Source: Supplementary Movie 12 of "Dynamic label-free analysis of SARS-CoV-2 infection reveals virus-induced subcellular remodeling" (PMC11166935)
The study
The authors film living human U2OS cells expressing the ACE2 receptor by holotomographic microscopy, which maps refractive index without labels, and use machine learning to outline cells and organelles and follow them over time, with and without infection.

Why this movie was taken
It is one of five representative movies of cells infected with the Wuhan strain ("W" in the frames); uninfected cells were filmed as a control. Right: refractive index alone, in grey. Left: the same field with computed masks: nuclei cyan, nucleoli magenta, mitochondria red, lipid droplets green, and cells outlined in white. The masks are software predictions, not stains. Images are maximal projections from -2 to +6 µm around focus. The printed clock runs from 00h00min to 22h00min; imaging began about 2-3 h after infection, but whether the clock starts then is not stated. The text gives one analysed image per 12 min; this file seems sampled more sparsely (about 45 distinct frames). Scale bar 20 µm.

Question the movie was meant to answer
Do the cells and their nuclei, nucleoli, mitochondria and lipid droplets change in shape, number or position during infection, and if so, when?

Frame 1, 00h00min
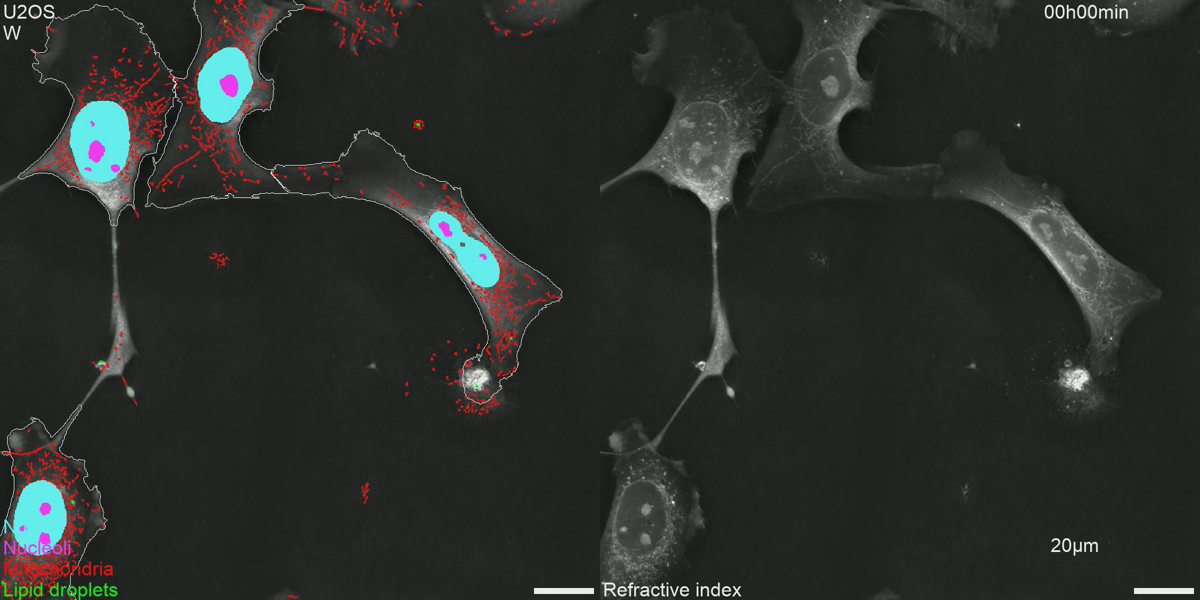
These are U2OS osteosarcoma cells, flat and adherent, given ACE2 so that SARS-CoV-2 spike can bind and the virus can enter. From other work, the viral RNA is then translated and copied in the cytoplasm on remodelled ER membranes, drawing on host ribosomes, lipids and energy. The movie asks whether that takeover shows in organelle form. Contrast comes from dry mass: protein- and RNA-dense nucleoli, where ribosomes are made, stand out from the more dilute nucleoplasm, and lipid droplets are denser still. Single virions are too small to see.

At this point the cells look largely healthy, as expected if infection is only hours old. They are spread and polarised, with thin lamellae and long processes; one fine, swollen tether runs between the two cells at the left. Most nuclei are smooth ovals with a few compact nucleoli. Mitochondria are short rods and threads, crowded around nuclei and reaching into the periphery, and lipid droplets are scarce. The elongated cell has a two-lobed nucleus, or possibly two touching nuclei; U2OS nuclei are often irregular, so this need not be viral. The dense granular body at its tip is probably remains of a dead cell, and "mitochondria" predicted there or on bare substrate are doubtful.

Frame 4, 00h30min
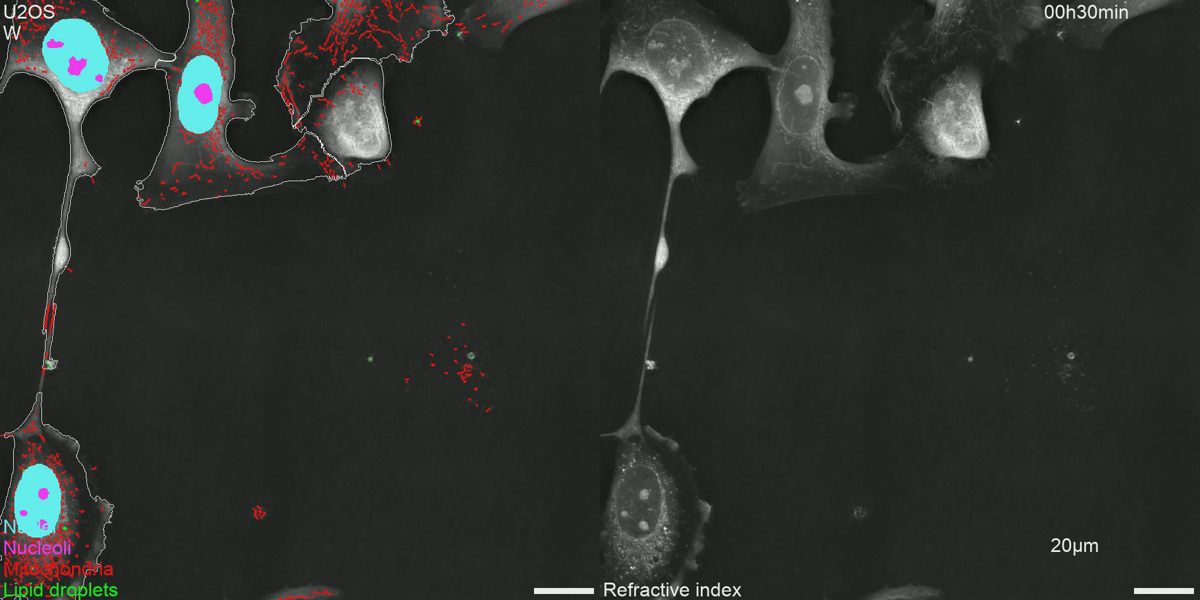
The cells are pulling hard on their attachments and moving, while their organelles stay much the same. The elongated cell has lost its long tail, contracting toward its contact with the central neighbour into a compact, thick body whose packed dry mass hides the nucleus. Fine fibres at its edge suggest membrane left on old adhesions. Probably rear adhesions gave way under actomyosin tension, but entry into mitosis or early distress could also round a cell; without visible chromosomes or blebs, I can't choose. The granular body at its old tip is gone, leaving faint particles; whether it detached or was carried off is unclear, and "mitochondria" still predicted there are false.

The upper tethered cell has moved roughly 30 µm away from its lower partner and lost its broad lamella, stretching the tether. In the cells still spread, nucleoli remain compact and lipid droplets scarce, so nothing here points specifically to viral takeover.

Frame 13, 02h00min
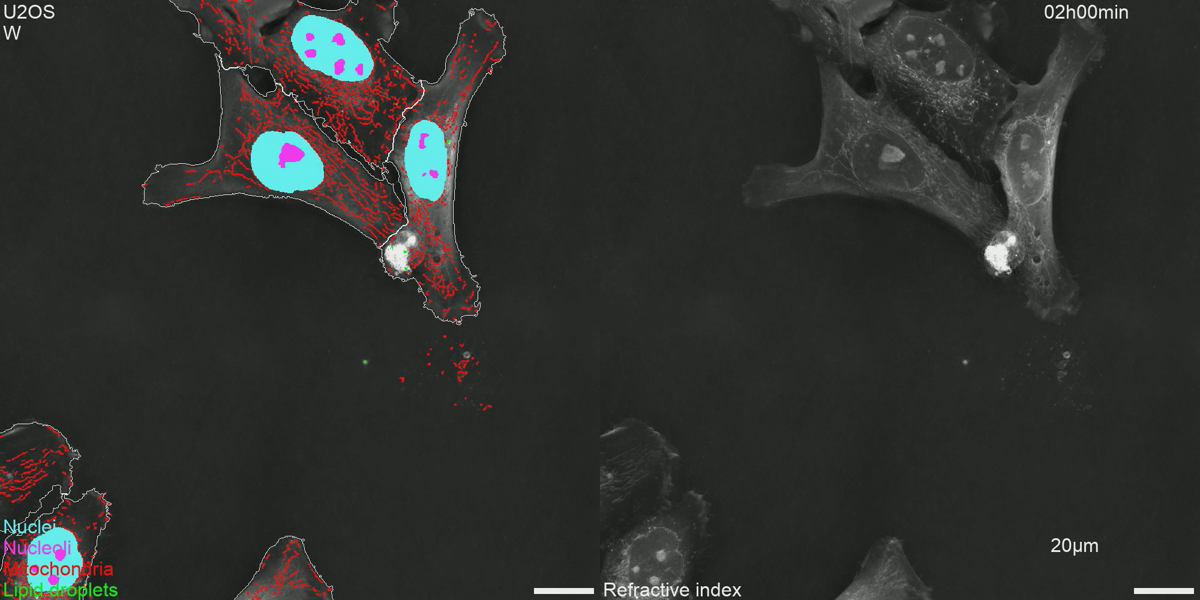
The contracted cell has recovered, so its rounding was a reversible mechanical event: it came back as one cell with one oval nuclear outline and two nucleoli, which corrects my earlier suggestion of mitosis or distress. Within half an hour it pushed out a broad lamella, then stretched into a bipolar shape, as actin-driven protrusion and new adhesions would allow. A dense granular body sits at its contact with the central cell, probably the earlier debris dragged along. A few small, dilute vacuoles now lie in its lower arm, possibly fluid-filled endosomes; too few to call viral.

The lower tethered cell lost its link by 01h00, and its partner migrated out of view. The central cell spread, its nucleus broadened, and its mitochondria now run as long threads along the cell axis, probably following microtubules, although flattening also makes them easier to detect. A neighbour with several compact nucleoli crawled in. Lipid droplets remain scarce, so motility still dominates, without clear organelle takeover.

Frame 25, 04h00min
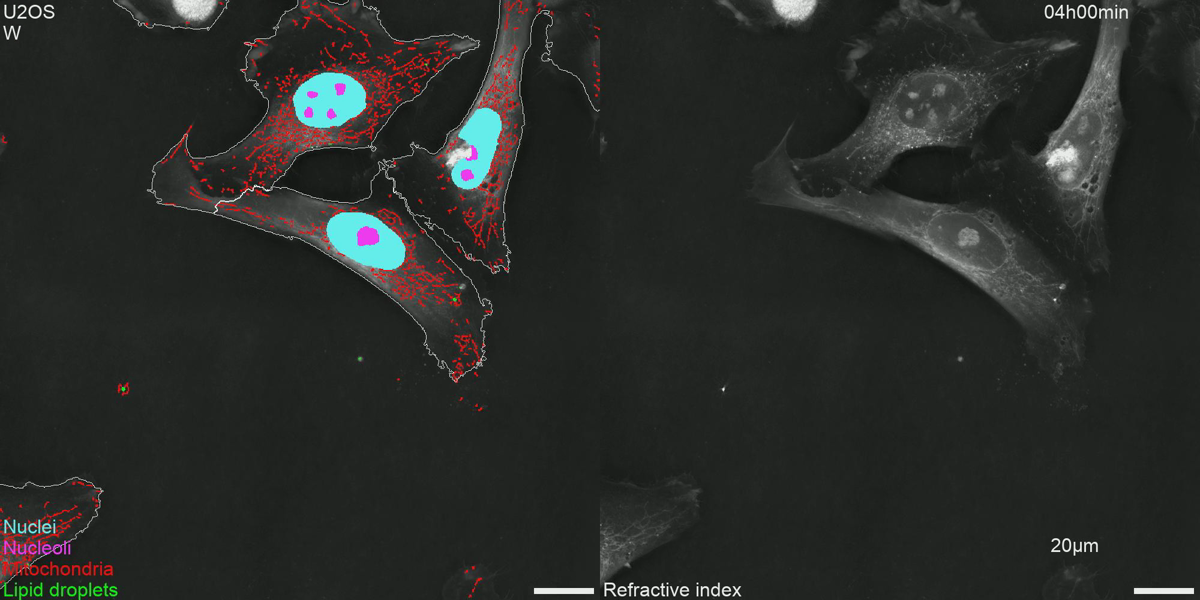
The right-hand cell is carrying both the dense granular body and its vacuoles as it crawls. By 02h30 it had moved away from its old attachment, drawing its rear into a thin tail. The tail then gave way and recoiled, and by 03h30 the cell had spread again. The granular body ends up over or beside the nucleus, so this cell has probably bound or engulfed it. The notch in the predicted nucleus is most likely this dense material hiding the edge, and the nucleoli briefly missing from the masks remained visible. Several small vacuoles now sit beside the nucleus, somewhat more than before. They may be endosomes or macropinosomes, possibly infection-related, but digestion of debris could also explain them.

The central cell elongated, and its mitochondria now appear shorter and gathered mainly on one side of the nucleus; its thickened body may hide others. Above it, the neighbour pulled away and opened a gap. Another cell compacted by 03h30, and a dense round body at that edge now could be it, in mitosis or dying. Nucleoli stay compact and lipid droplets scarce.

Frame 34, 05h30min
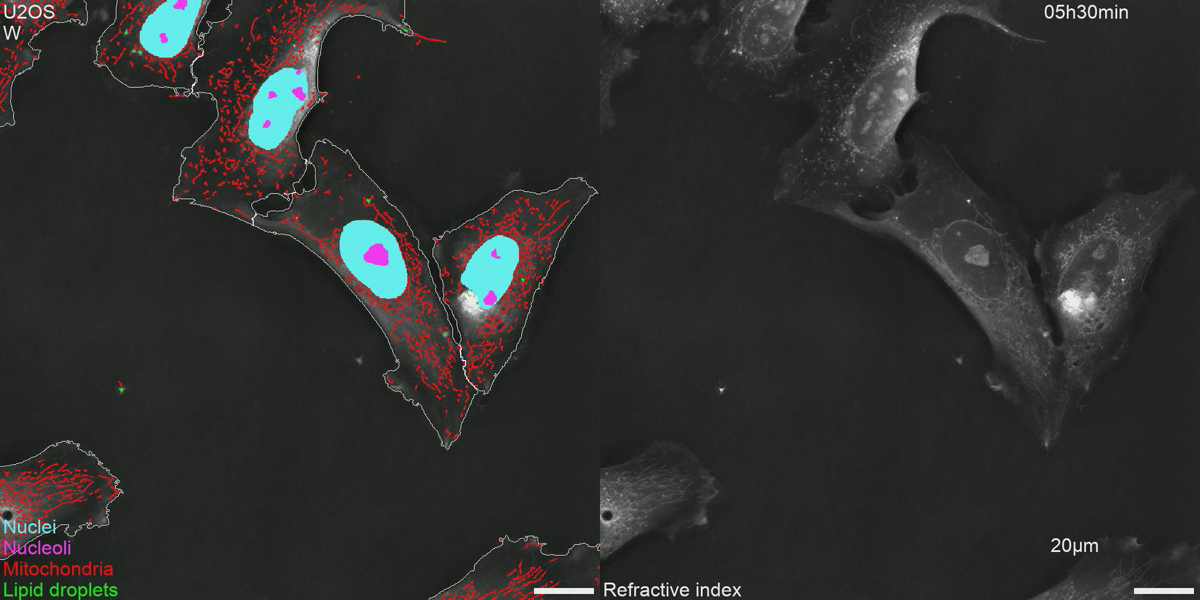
The cells are still mainly crawling, while the first hint of organelle change appears in the upper cell. The right-hand cell again moved ahead of its rear, stretched it into a thin tail by 05h00, then withdrew it and spread into a broad triangle, probably as rear adhesions yielded to actomyosin tension. Its granular body travels with the nucleus, which favours engulfment; when it briefly lay clear, the nucleus showed a smooth oval edge, so the notch was indeed masking. The large vacuoles stood out at 04h30 but are now fewer and smaller, so they don't yet look like progressive viral vacuolation.

The central cell spread a thin lamella almost free of mitochondria. The upper cell pulled away, and tension probably elongated its nucleus; its mitochondria now look shorter and more scattered. That could be infection-related fission, but flattening or segmentation could also explain it. Nucleoli stay compact and lipid droplets few.

The dense round body gave way to a flat, nucleated cell, so transient rounding, possibly mitosis, is likelier than death.

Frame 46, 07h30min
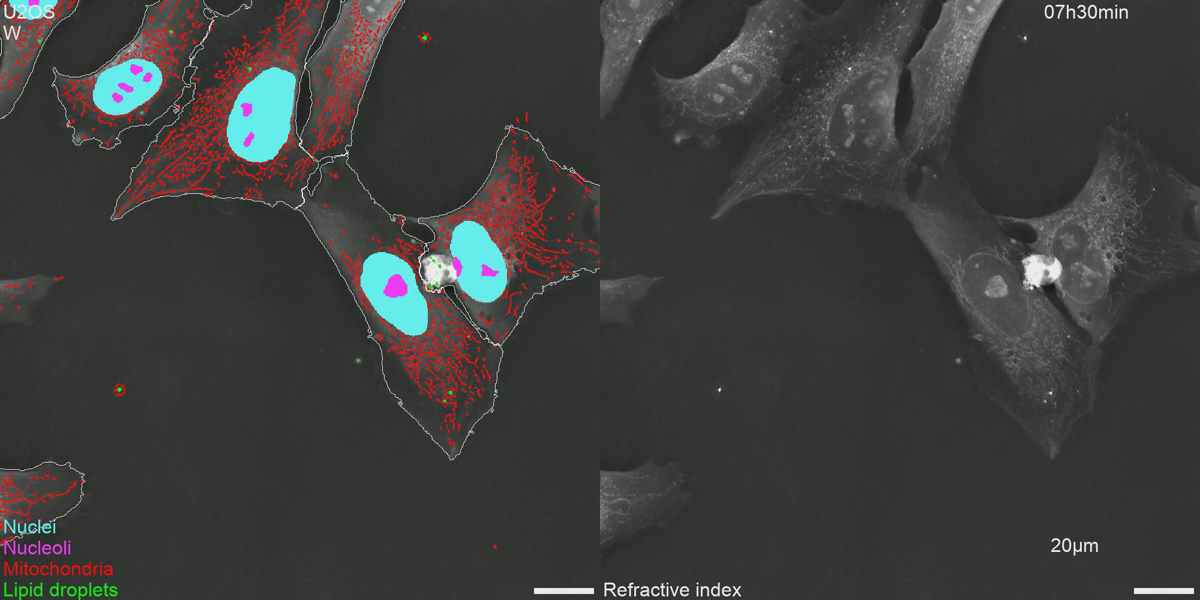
The upper cell's mitochondrial change has reversed, so the short, scattered forms at 05h30 were probably not the start of viral fission. As this cell moved toward the central cell and spread, its thick edge beside the nucleus flattened. Its mitochondria became longer threads fanning toward the protruding tip from 06h30, probably along microtubules, although thinning also makes threads easier to trace.

The central cell narrowed its upper lamella and kept most mitochondria on the other side of the nucleus, while holding contact with both neighbours. The right-hand cell likewise gathered mitochondria away from its contact side; its few vacuoles persist without clear accumulation.

The granular body shifted to this cell's edge by 06h00 and now bulges between the two cells. This weakens my engulfment reading: it was probably surface-bound debris, though expulsion is possible. Lipid droplets predicted inside it, and the nucleolus predicted beside it, are doubtful. Elsewhere nucleoli remain compact and droplets scarce, so no sustained viral remodelling is evident.

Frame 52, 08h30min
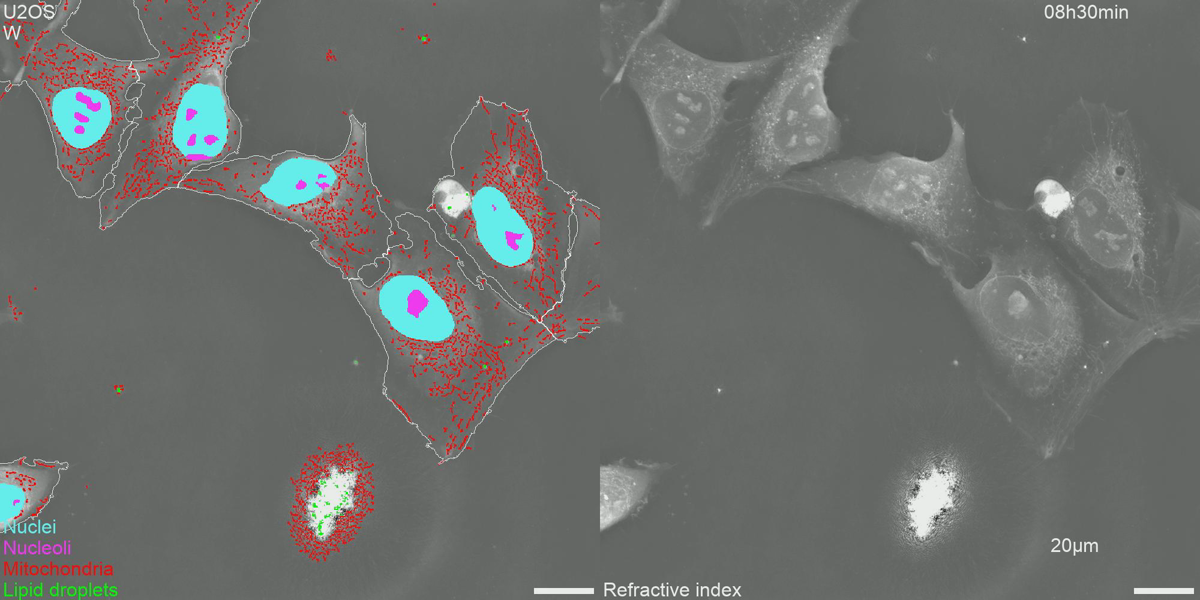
A third cell has pulled itself into the space between the upper and central cells. By 08h00 its lamella reached the central cell; over the next half hour its rear withdrew and its nucleus advanced nearly 40 µm, turning sideways. That speed suggests release of old adhesions and contractile recoil rather than steady crawling. The upper cell narrowed and shifted away, and the central cell lost its long upper lamella.

The right-hand cell carries the granular body at its edge, now clear of a smooth oval nucleus, which further supports surface binding. One vacuole still stands out.

A very dense body has appeared on bare substrate, probably a detached, dying cell or clump that settled from the medium; whether infection killed it can't be told. Its predicted mitochondria and droplets are doubtful. Mitochondria look shorter in every cell at once, but the background rose at the same time, so this may be impaired detection rather than synchronous fission. Nucleoli stay compact and droplets scarce.

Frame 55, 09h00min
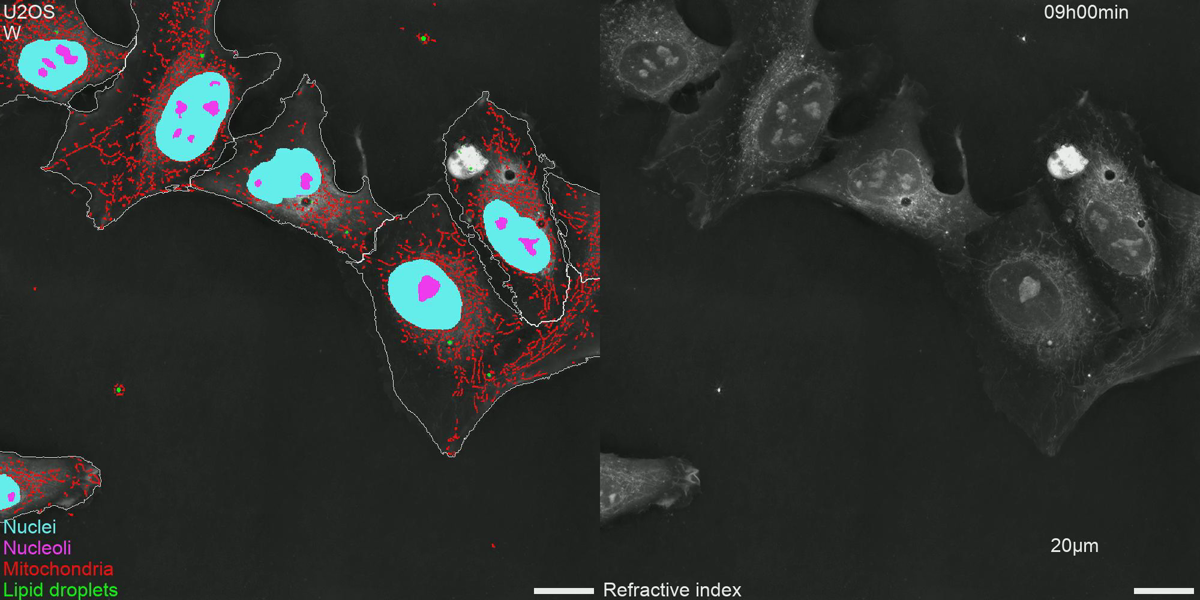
The cells keep re-spreading after the recoil, and vacuoles now stand out in two of them. The cell that pulled in between its neighbours extends a new lamella from its upper side, while its former tail leaves a thin retraction fibre on the substrate. Beside its nucleus lies a new round, dilute vacuole, and the right-hand cell now shows two. Endosomal swelling or macropinocytosis could produce these, with infection a possible driver, but the numbers are still small and this cell's vacuoles have come and gone before. The upper cell spreads a broad lamella, and its nucleus looks larger, probably through flattening.

Long mitochondrial threads are back in the upper and central cells as the background falls, so the shortening at 08h30 was mostly impaired detection. The dense body on the substrate has gone, so it was never firmly attached.

The recoiled cell's lobed nuclear mask is doubtful: its nucleus looks more oval in refractive index, with more nucleoli than predicted. Lipid droplets stay scarce.

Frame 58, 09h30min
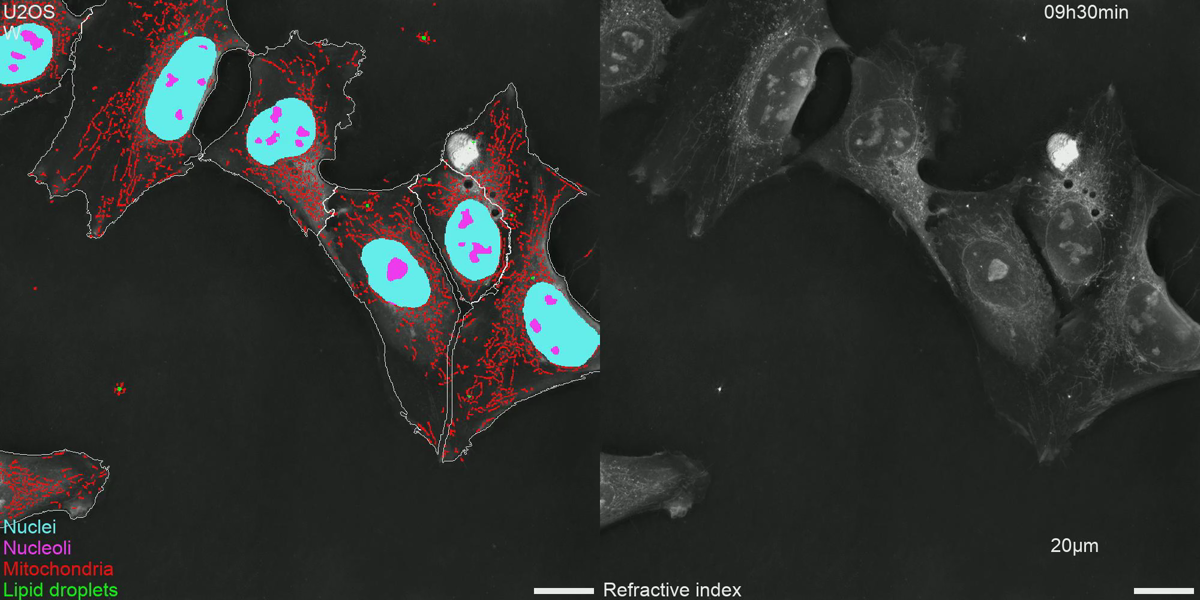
The recoiled cell has turned its new protrusion into a broad, ruffled lamella, and its nucleus followed by about 14 µm, as expected if actin pushes the front while contractility draws the body after it. It now curls against the upper cell, enclosing a small bare gap between them. Its nucleus is a smooth oval with several nucleoli, confirming that the lobed mask was wrong, and its single vacuole has faded to a trace.

The right-hand cell keeps its vacuoles: two clear ones and a smaller one cluster between the nucleus and the granular body. They may be persistent endosomes, but the count is still small. A neighbour with three nucleoli has moved in beside it. The new border cuts through the vacuole cluster, so cell ownership there is doubtful, and the long mitochondria previously assigned to the central cell probably belonged partly to this neighbour.

The central and upper nuclei narrowed as their cells did, suggesting mechanical deformation. Nucleoli stay compact and droplets scarce.

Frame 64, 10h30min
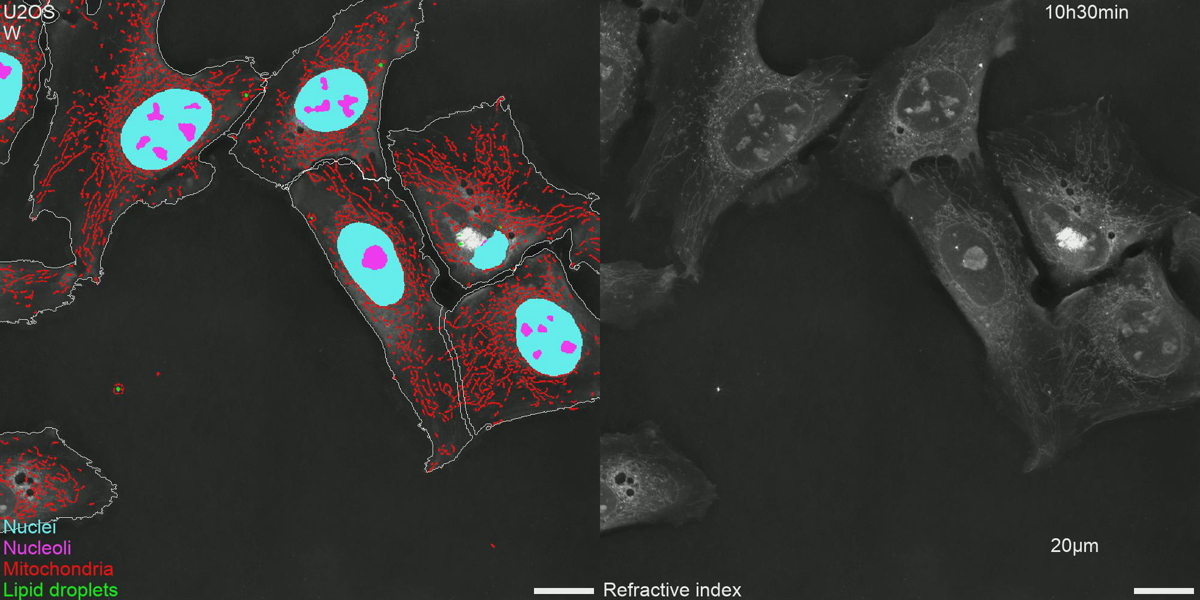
The right-hand cell spreads into a broad fan, and its long mitochondria radiate from the nuclear region, probably along microtubules. Its granular body travels nearly 30 µm from the edge to the nucleus within an hour and becomes lumpier. Retrograde actin flow could carry surface-bound debris at this speed, but uptake with dynein transport is possible, so engulfment is open again. The nucleus was a full oval at 10h00min, so its truncated mask is probably the body hiding it.

Three or four vacuoles stay in this cell, ahead of the nucleus. As a gap opens, the 09h30min border through them proves wrong: they and the long mitochondria nearby belong to this cell, not the neighbour.

The cell re-entering at lower left also shows clustered vacuoles. A cell at that edge already held one or two between 05h30min and 07h00min, so this is probably not a new onset there. With one again in the recoiled cell, three cells now carry them. Similar round vacuoles occur in uninfected control fields of this study, so infection is not needed to explain them.

The upper nucleus broadens again as its cell spreads, supporting reversible mechanical deformation. Nucleoli stay compact and droplets scarce.

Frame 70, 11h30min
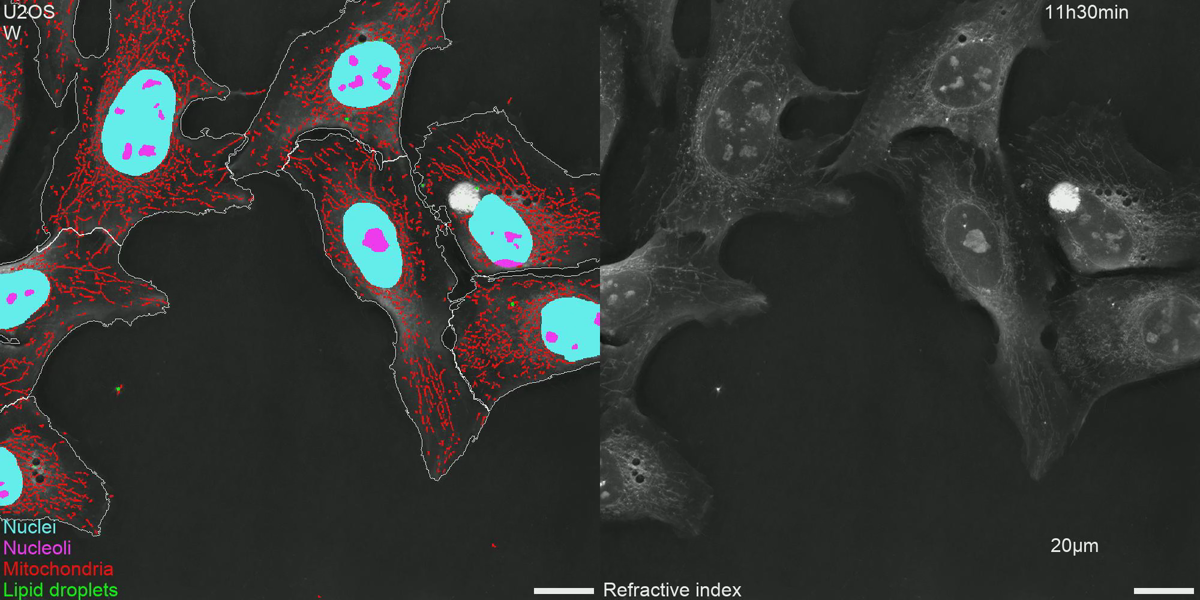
The cells are mostly renegotiating contacts, with vacuoles still limited in number. The recoiled cell moves away, its nucleus advancing about 14 µm, and the upper cell's side arm narrows to a thin strand between them, probably as their adhesion comes under tension. Meanwhile the upper cell pushes out a lower protrusion toward the recoiled cell's trailing tip, and its nucleus turns and elongates with the new cell axis. Another cell crawls in at the left.

In the right-hand cell, the granular body slid off the nucleus to the cell edge by 11h00, then lay beside the nucleus, rounder and smoother. The nucleus is again a full oval with nucleoli, confirming that the truncation was masking. This back-and-forth fits surface-bound debris at least as well as uptake, so engulfment stays unproven.

Four or five small vacuoles remain in this cell. Those in the lower-left cell look smaller than before, arguing against steady viral swelling. Nucleoli stay compact, though the crescent-shaped one predicted at the right-hand nuclear rim is doubtful; droplets remain scarce.

